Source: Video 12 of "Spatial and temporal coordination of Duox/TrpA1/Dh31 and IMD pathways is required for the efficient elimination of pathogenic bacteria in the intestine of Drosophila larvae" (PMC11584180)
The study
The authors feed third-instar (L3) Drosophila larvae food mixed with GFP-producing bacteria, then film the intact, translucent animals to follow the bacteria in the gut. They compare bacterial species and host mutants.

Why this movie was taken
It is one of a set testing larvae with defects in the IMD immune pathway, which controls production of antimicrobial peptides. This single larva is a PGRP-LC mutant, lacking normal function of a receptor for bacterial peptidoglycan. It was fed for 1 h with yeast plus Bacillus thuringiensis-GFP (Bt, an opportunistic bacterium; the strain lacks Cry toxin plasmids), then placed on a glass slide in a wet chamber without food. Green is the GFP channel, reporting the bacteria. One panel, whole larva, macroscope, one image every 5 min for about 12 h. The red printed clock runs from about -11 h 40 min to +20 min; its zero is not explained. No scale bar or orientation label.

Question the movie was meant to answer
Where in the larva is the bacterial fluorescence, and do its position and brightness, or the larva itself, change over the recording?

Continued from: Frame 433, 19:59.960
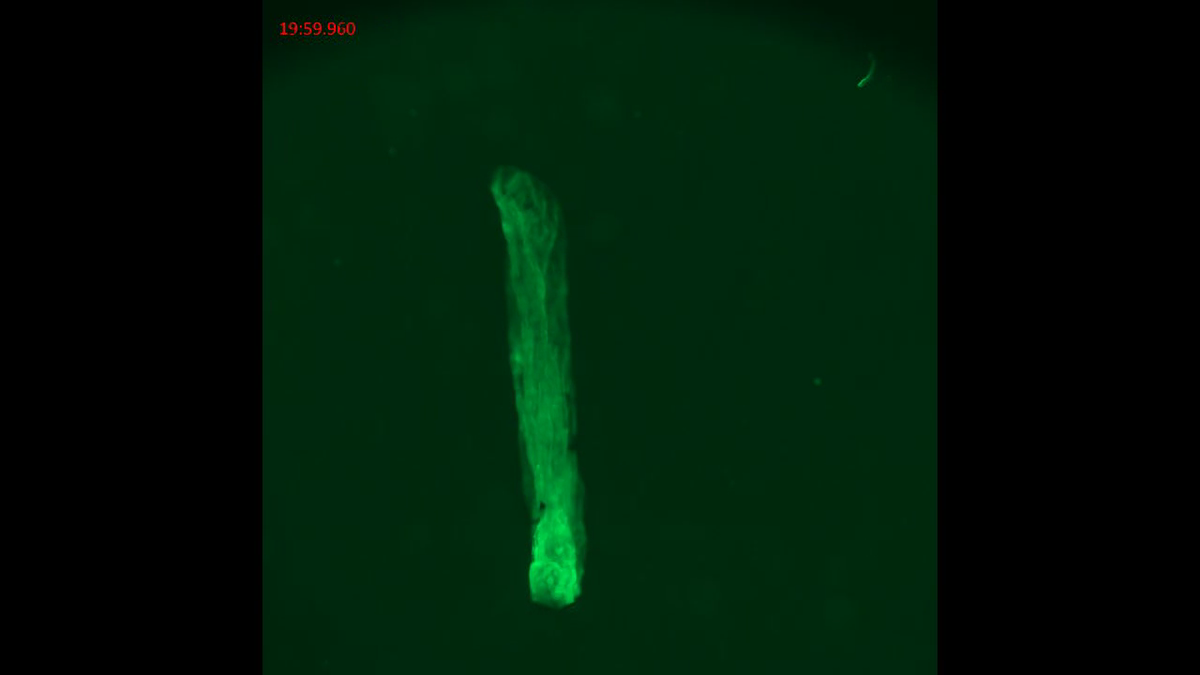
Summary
A larval gut normally pushes food along by peristalsis, while enterocytes and antimicrobial peptides limit swallowed microbes; without PGRP-LC, the peptide response should be weakened. At -11:40, Bt-GFP was packed in the probable anterior midgut, with folded signal nearer the head. The mass kept changing shape until about -10:20, and the head and front loops until about -9:40, but its rear edge moved back only about 3% of body length. Then movement ceased. The rear flank was already narrowing, suggesting lost turgor. From then on the plug faded in place, leaving a weak patch at -5:05 and almost nothing distinct by -2:05; local spread of GFP, then breakdown, quenching or bleaching, could explain this. A second signal rose at the tail from about -8:50, in the segment ahead from about -6:30, and in the middle of the body after about -4:00, and was still climbing at +0:20. The larva was probably dead for much of the recording, though the time of death cannot be fixed.

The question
The movie answers this largely. Bt fluorescence starts in the front half (-11:40), stays there without a bolus reaching the hindgut, and fades in place (-9:35 to -2:05). The larva stops moving by about -9:40, then narrows and collapses. Fluorescence does not simply vanish: between -5:05 and +0:20 the rear gains several times what the front loses, and the larva's summed signal returns to about its starting level. Companion movies help. In a control larva fed Bt, movement continues for about 10 h and the summed signal halves; its tail brightens early but levels off, and the middle of the body does not gain. In a Rel mutant fed the same Bt, the plug fades while diffuse signal fills the motionless body, raising the sum about 2.5-fold. This larva's late rise is weaker but more like the Rel mutant's. It fits Bt persisting and growing after death, but one animal per genotype cannot prove that, or show that the PGRP-LC defect caused death.

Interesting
1. The rear brightens from the tail forward while the front fades. Signal lost from the plug is too small to supply the gain, so new fluorescence appears. Bt growth in dead tissue is my leading guess, with moderate confidence; the tail's own early gain may be mostly autofluorescence, since the control's tail brightens too. The rise is nearly linear rather than exponential, which limited oxygen or nutrients could explain. Spectral imaging, plating of rear segments and larvae fed non-fluorescent Bt would test this.

2. The plug holds its position while the gut is still moving, then after movement stops. Early holding suggests a closed exit, perhaps the valve-like narrowing described between anterior and acidic midgut (PMC2933646); later holding needs only a dead gut. Imaging labelled visceral muscle, with inert fluorescent beads as a comparison, would separate them.

3. The bright rear signal begins far from the plug, with no bolus seen between. Bt may have leaked at low density into the body cavity, or a few cells may have passed along the gut unseen; confidence in either is low. Sections with a septate-junction marker, a dye-leak assay and a DNA stain for Bt would distinguish these.

